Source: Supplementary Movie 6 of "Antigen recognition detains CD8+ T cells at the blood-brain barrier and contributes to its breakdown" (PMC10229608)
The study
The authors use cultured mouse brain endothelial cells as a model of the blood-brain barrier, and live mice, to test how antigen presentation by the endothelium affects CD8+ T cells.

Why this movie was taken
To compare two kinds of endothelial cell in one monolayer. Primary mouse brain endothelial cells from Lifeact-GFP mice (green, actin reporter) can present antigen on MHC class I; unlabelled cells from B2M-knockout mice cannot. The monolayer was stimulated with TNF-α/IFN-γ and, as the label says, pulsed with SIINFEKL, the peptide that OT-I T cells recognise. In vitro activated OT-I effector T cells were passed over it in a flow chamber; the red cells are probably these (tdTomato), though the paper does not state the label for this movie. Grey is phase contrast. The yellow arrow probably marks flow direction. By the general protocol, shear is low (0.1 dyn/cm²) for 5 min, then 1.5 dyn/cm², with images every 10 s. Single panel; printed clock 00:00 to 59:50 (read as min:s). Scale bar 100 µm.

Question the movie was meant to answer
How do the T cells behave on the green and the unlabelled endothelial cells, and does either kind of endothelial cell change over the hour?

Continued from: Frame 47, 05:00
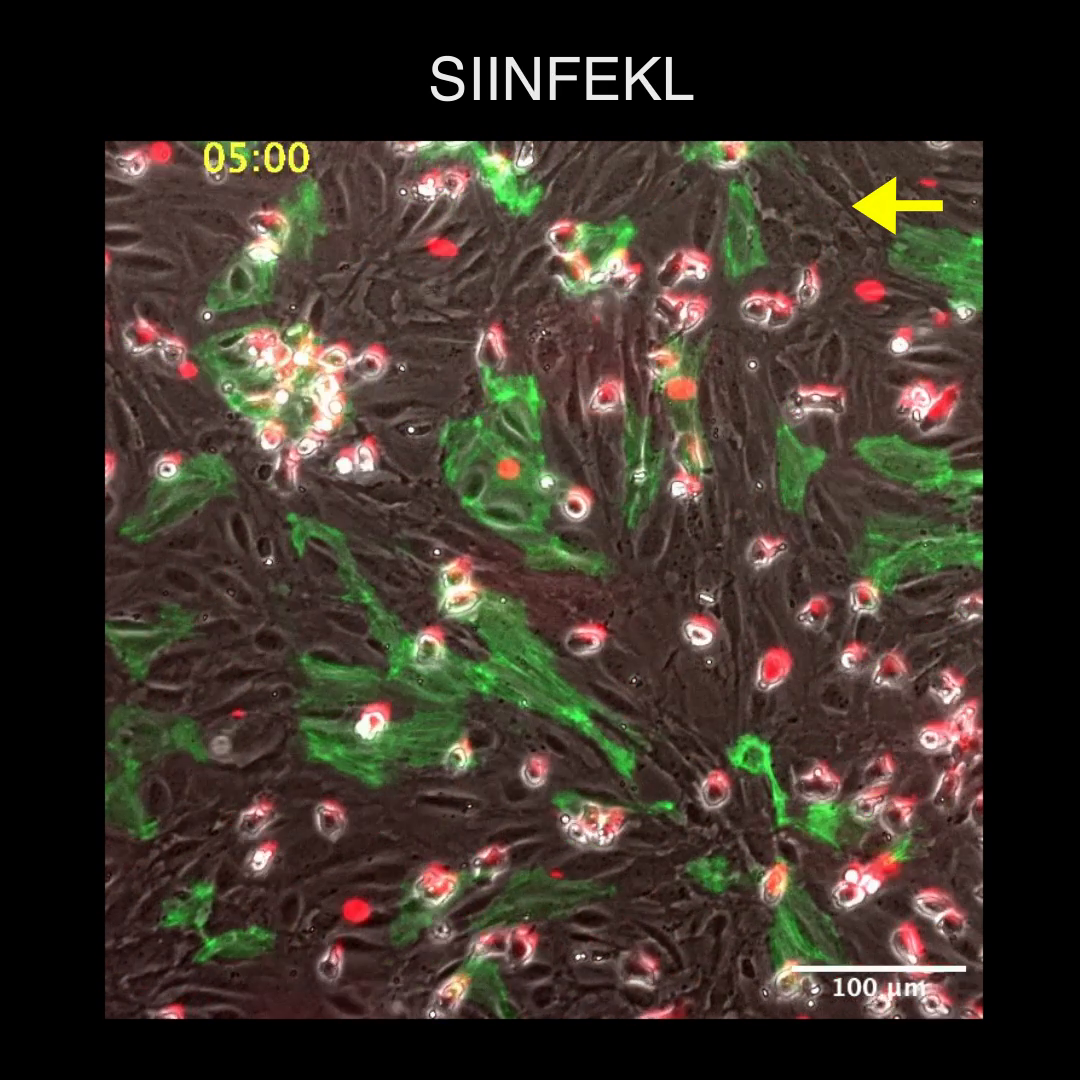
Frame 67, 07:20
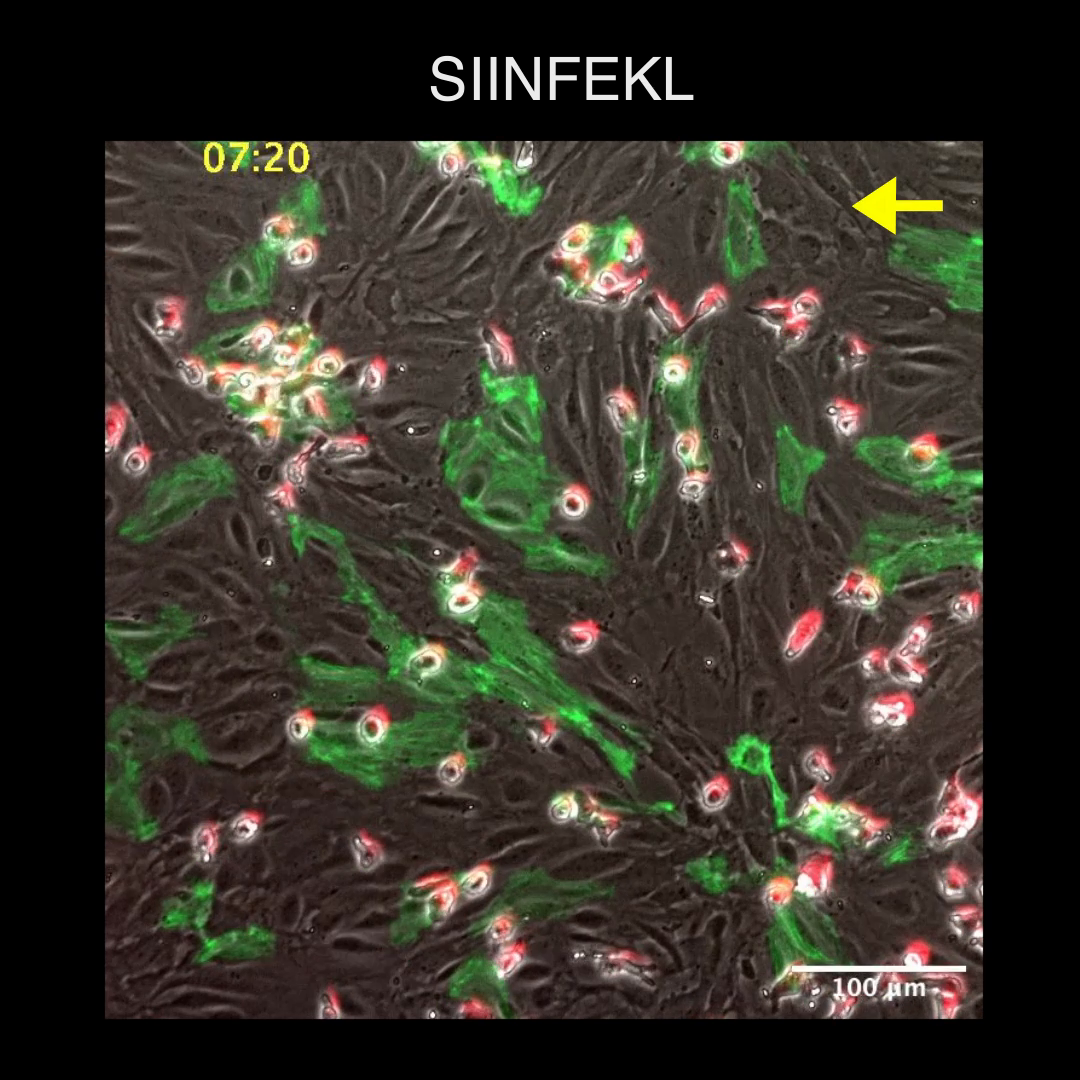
The T cells have probably passed from loading into the physiological-shear phase, and most of the arrested ones resist it. The blurred passing cells still present at 05:00 are gone by 05:20 and do not return in number, supporting the suspected shear step. One round cell over knockout endothelium disappears by 05:50, probably detached, while a large spread neighbour crawls about 25 µm upstream.

On Lifeact-GFP endothelium, T cells on the spindle-shaped cell stay put. Others move onto the compact GFP cell beside the stalked ring and remain there, as if crawlers stop once they reach antigen. A clump also shifts downstream until it touches the T cell at another GFP cell's tip. This favours a recognition stop signal, but T cell–T cell adhesion remains possible. The stop is also not universal: one T cell on the broad GFP island moves about 35 µm downstream while its partner stays.

GFP cells keep their outlines and actin bundles where crowding leaves them visible, and the knockout layer remains intact.

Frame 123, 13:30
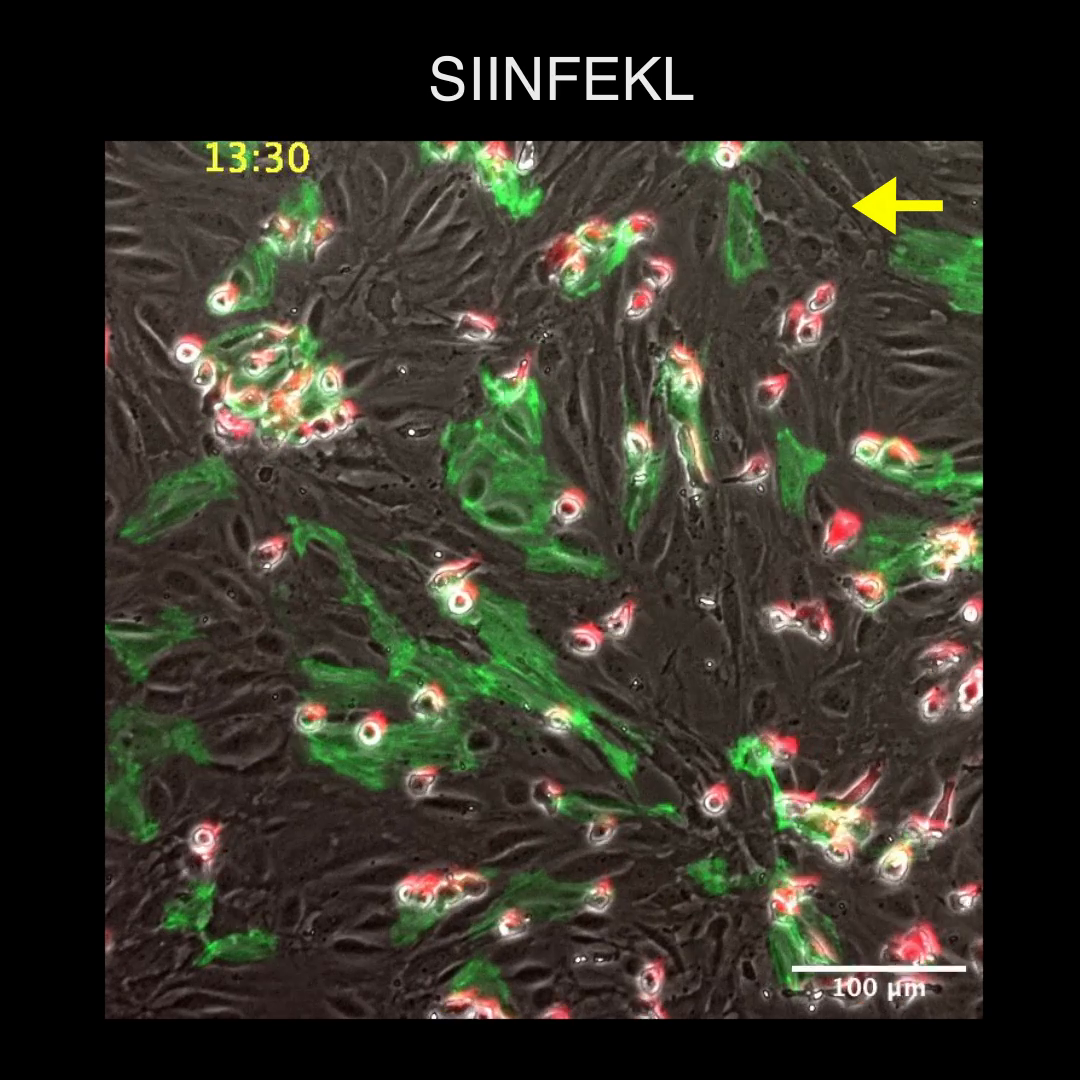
The T cells are redistributing from knockout onto antigen-competent endothelium before any endothelial cell clearly contracts. About 42% of T cells lie on or within 5 µm of a Lifeact-GFP cell at 07:20 and about 56% at 13:30, although this zone covers only about 30% of the field. Motility differs in the same way: from 10:00, T cells over knockout cells shift a median of about 5 µm in a minute, those on GFP cells about 2 µm. Stragglers below the large GFP island join it, and another GFP cell gains a cluster. This strengthens the stop-signal reading, probably through TCR signalling that tightens integrin adhesion, although T cell–T cell contact could help build clusters.

The compact cell beside the stalked ring looks like a dense round mass by 10:20, but its Lifeact footprint stays near 650–800 µm². The round, phase-bright outline belongs to T cells lying on it, and the same holds for its small neighbour, which a T cell covers by 11:20. A T cell touches the ring cell by 13:30, and its centre remains open.

Over knockout endothelium T cells keep crawling, one about 65 µm downstream, and most cells beneath their paths stay flat. Several minutes of contact with antigen-competent cells therefore change T cell behaviour first.

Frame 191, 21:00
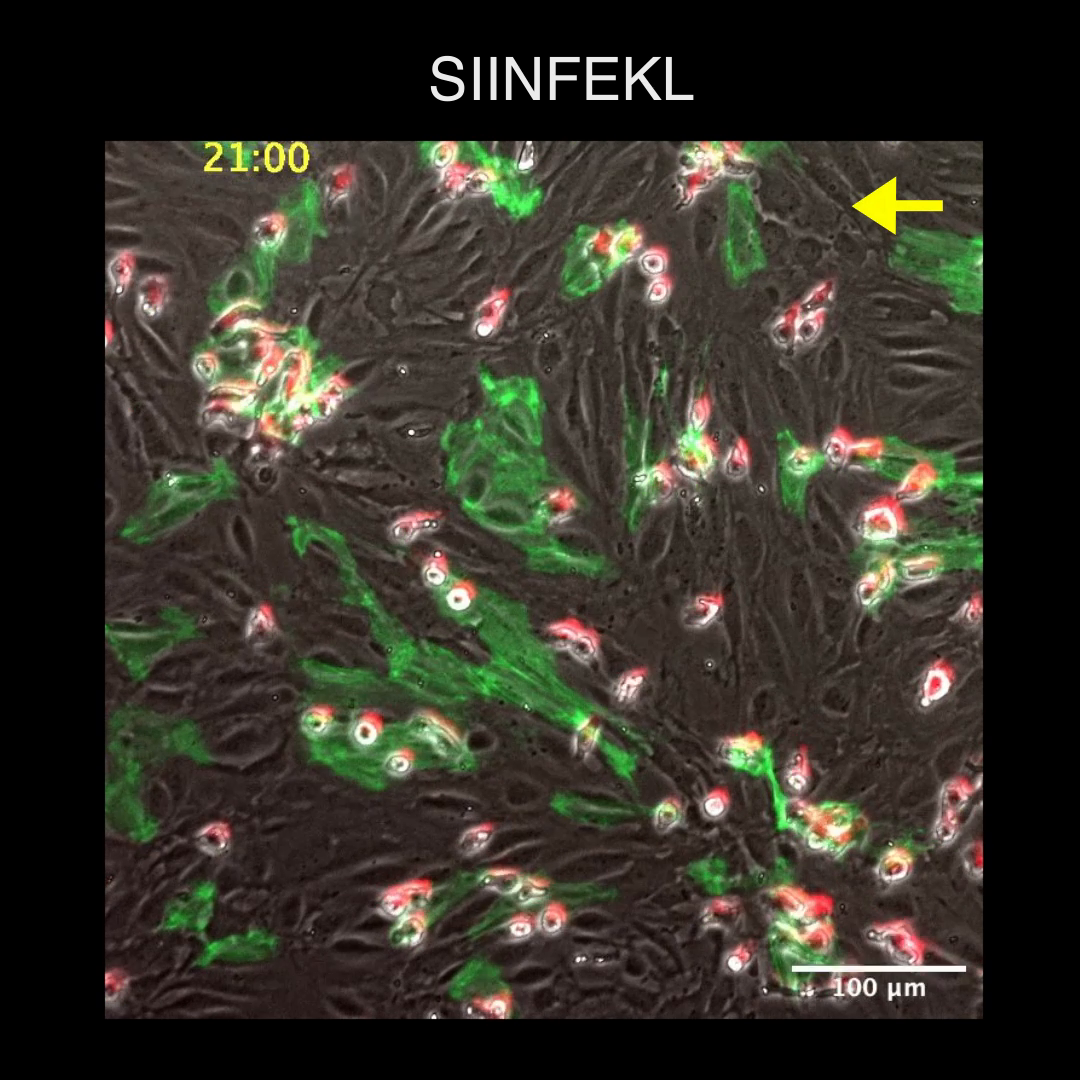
Antigen-competent endothelium now shows its first clear contraction. The spindle-shaped Lifeact-GFP cell, occupied by T cells since the first minutes, keeps its long process until about 17:00, then collapses by 18:30; its Lifeact area falls from about 1,100 to 750 µm², and thin strands stay behind at its upper end, as retraction fibres would. In the large crowded island, the GFP cell on the upstream side also begins to draw in, from about 1,150 to 800 µm² between 13:30 and 18:40. Both follow many minutes of occupancy by several T cells, which fits a delayed consequence of recognition: actomyosin contraction with loss of adhesion, possibly from perforin/granzyme attack. Neither loses its Lifeact signal, so lysis is not shown.

T cells hide the GFP cells near the lower edge, but their Lifeact outlines persist between them, so no contraction can be claimed there. A T cell now sits on the stalked ring cell, whose ring and stalk remain.

Stopping is not obligatory: one T cell crosses the broad ring-patterned GFP island and leaves by 21:00 without visible damage. Over knockout endothelium, a touching pair separates and one travels roughly 90 µm, yet the cells beneath stay flat. Crawling itself is therefore an unlikely cause.

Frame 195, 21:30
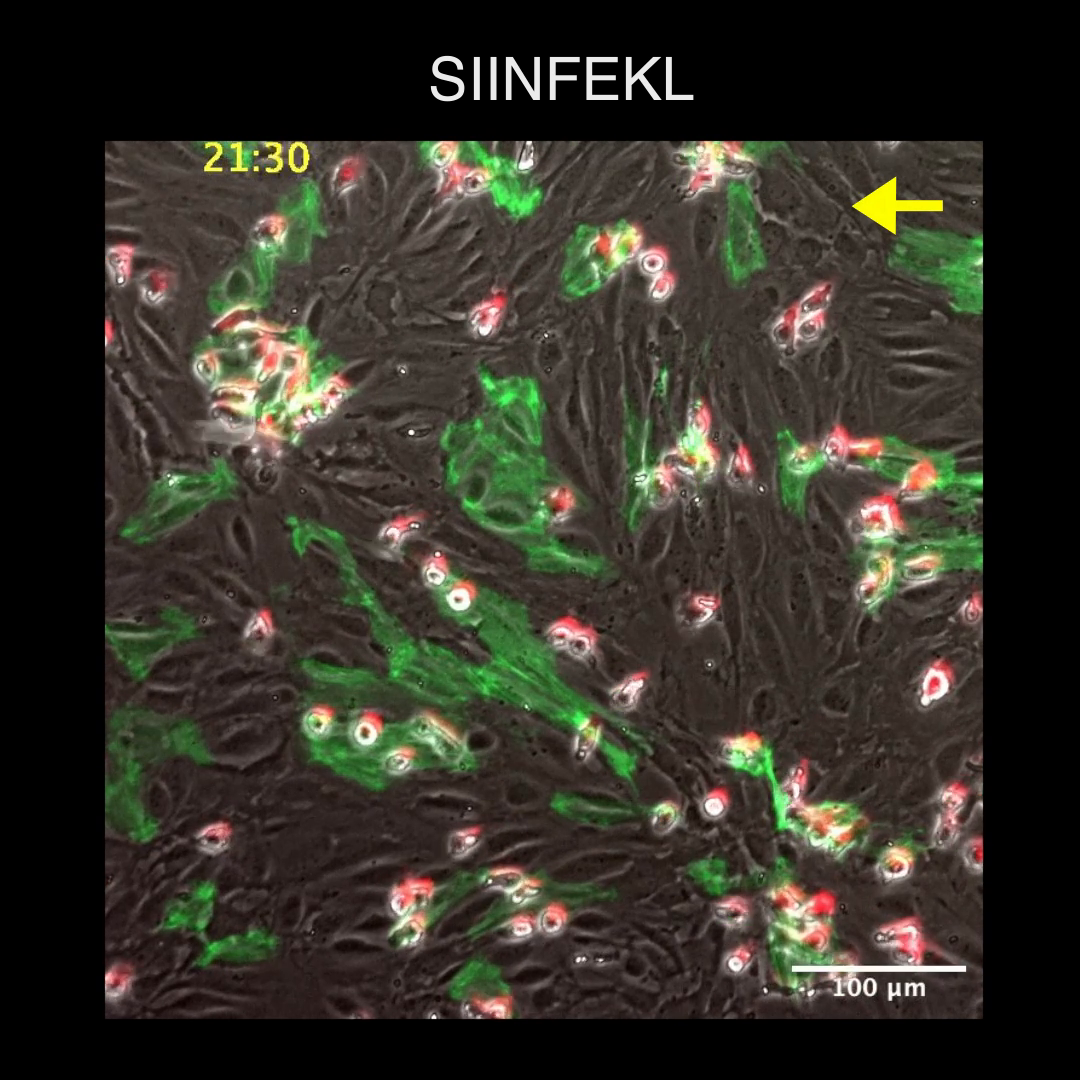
The system is between visible steps: T cells over knockout endothelium keep crawling while those on antigen-competent cells mostly hold. Over knockout cells, one T cell below the long GFP cells and another near their upper end each move about 7 µm downstream in 30 s. A third, beside the crowded lower GFP cell, moves a similar distance upstream towards it. That is roughly 14 µm/min, and the opposed directions again argue against drag by flow. Not all are motile, since a pair beside the long GFP cell hardly shifts.

On the broad lower GFP island, three rounded T cells stay in place, as does the one straddling the narrow part of a long GFP cell. Lifeact signal is strong along that contact, which could be actin gathering at a synapse or simply a thicker, folded edge; it does not change here.

No further GFP cell clearly contracts, and the collapsed spindle cell stays attached. Sustained TCR engagement therefore seems compatible with a long silent phase before any collapse. Most knockout cells remain flat, but one unlabelled cell near the downstream edge has narrowed and its borders have turned phase-bright, so the unlabelled layer is not entirely unchanged.

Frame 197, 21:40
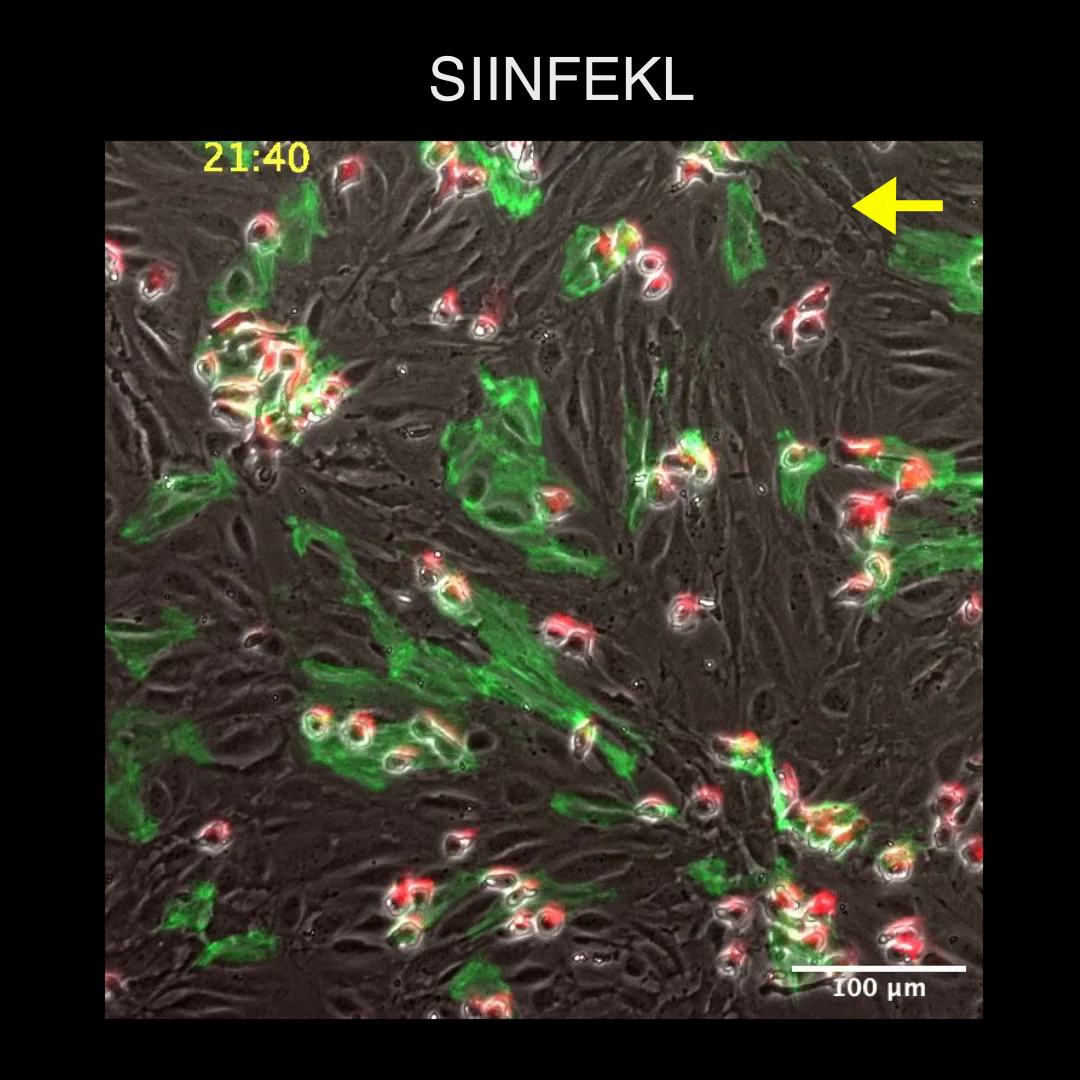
The T cell layer is abruptly reorganised, and the weakly anchored cells are the ones lost. Between consecutive frames about ten T cells disappear, nearly all of them over knockout endothelium, including a large phase-bright one and the one near the upper end of the long GFP cells. One T cell also leaves a broad GFP island, so antigen does not guarantee retention. Most T cells on the large cluster and lower GFP island stay, consistent with recognition strengthening integrin adhesion, though crowding could also shelter them.

So many losses at once do not fit ordinary crawling. A flow disturbance, a later shear step than I inferred, or a short recording gap could explain them; the widespread loss of halos also points to refocusing. One T cell over knockout endothelium is replaced on the spot by a small phase-dark body with faint tdTomato. It may have flattened, partly inserted itself into the monolayer or been sheared down to a remnant, so transmigration cannot be claimed.

The spindle-shaped GFP cell that had already collapsed shows its Lifeact signal as a compact cap once an adjoining T cell vanishes. This continues or uncovers the earlier contraction and is not a new responder. Most other GFP outlines hold.

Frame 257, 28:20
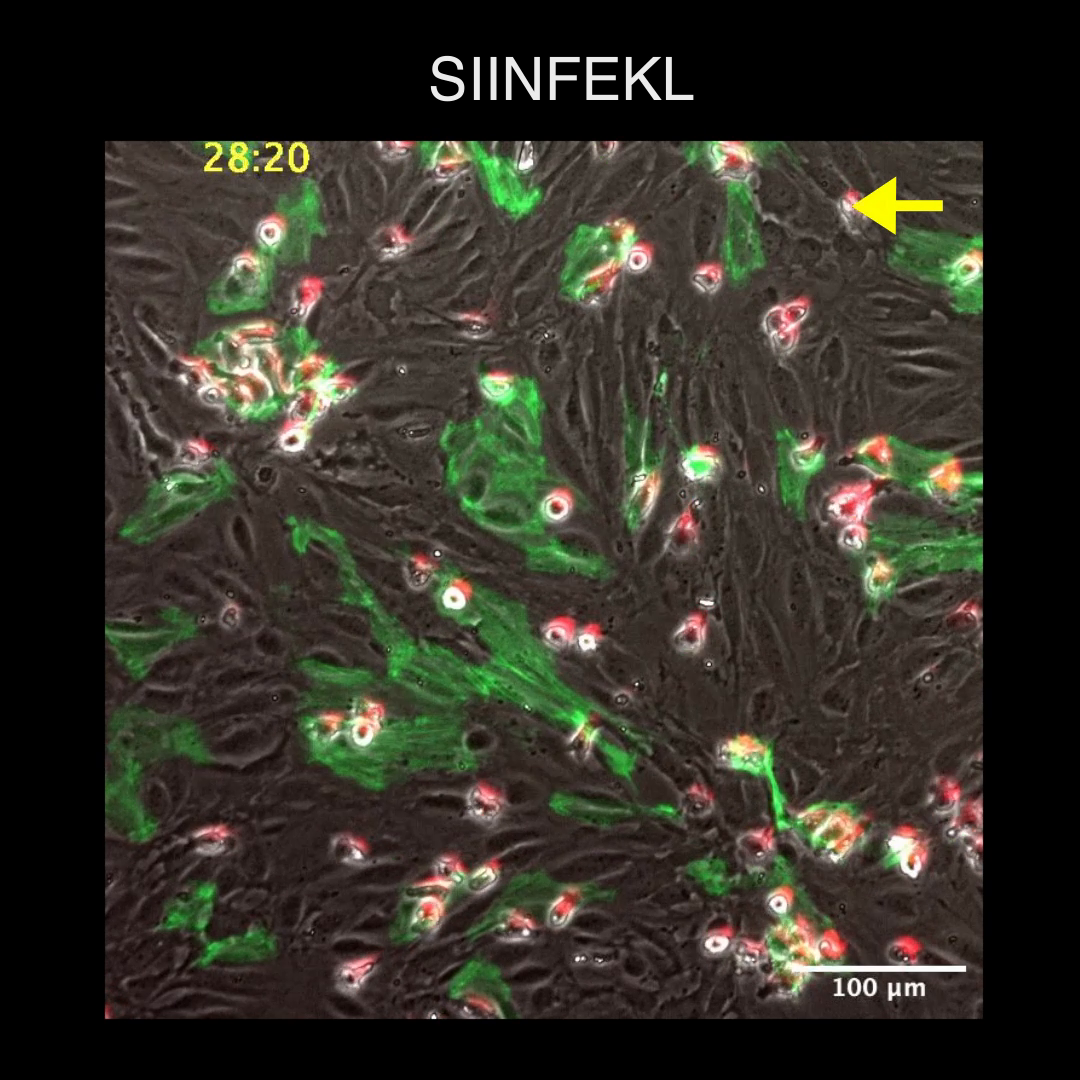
The two antigen-competent cells already contracting become more compact, while T cells continue to exchange between the endothelial types. The collapsed spindle cell condenses into a discrete, phase-bright ball by about 26:10, its Lifeact area falling to about 390 µm², and it persists as its T cells shift away, one onto knockout endothelium. This makes contraction likelier than mere unmasking. In the large cluster, the upstream-side GFP cell shrinks from about 850 to 600 µm² and by 26:10 is joined to its surroundings by a thin Lifeact strand, as expected if actomyosin pulls the body in while a residual adhesion holds. Perforin/granzyme injury could drive both; death remains unproven.

Recruitment continues: a crawler from knockout endothelium reaches the ring-patterned GFP island by 26:10 and holds there for over two minutes. But release also occurs. One T cell leaves the broad lower island for knockout cells, and the narrow GFP cell below loses its tip contact; both GFP cells stay spread.

Knockout endothelium mostly stays flat beneath crawlers. The exception is the unlabelled cell near the downstream edge, which narrows further between phase-bright borders by 22:40–26:10, before a T cell is seen beside it near 28:20. Spontaneous retraction or injury spreading from neighbours could explain it, so contraction is not strictly confined to GFP cells.

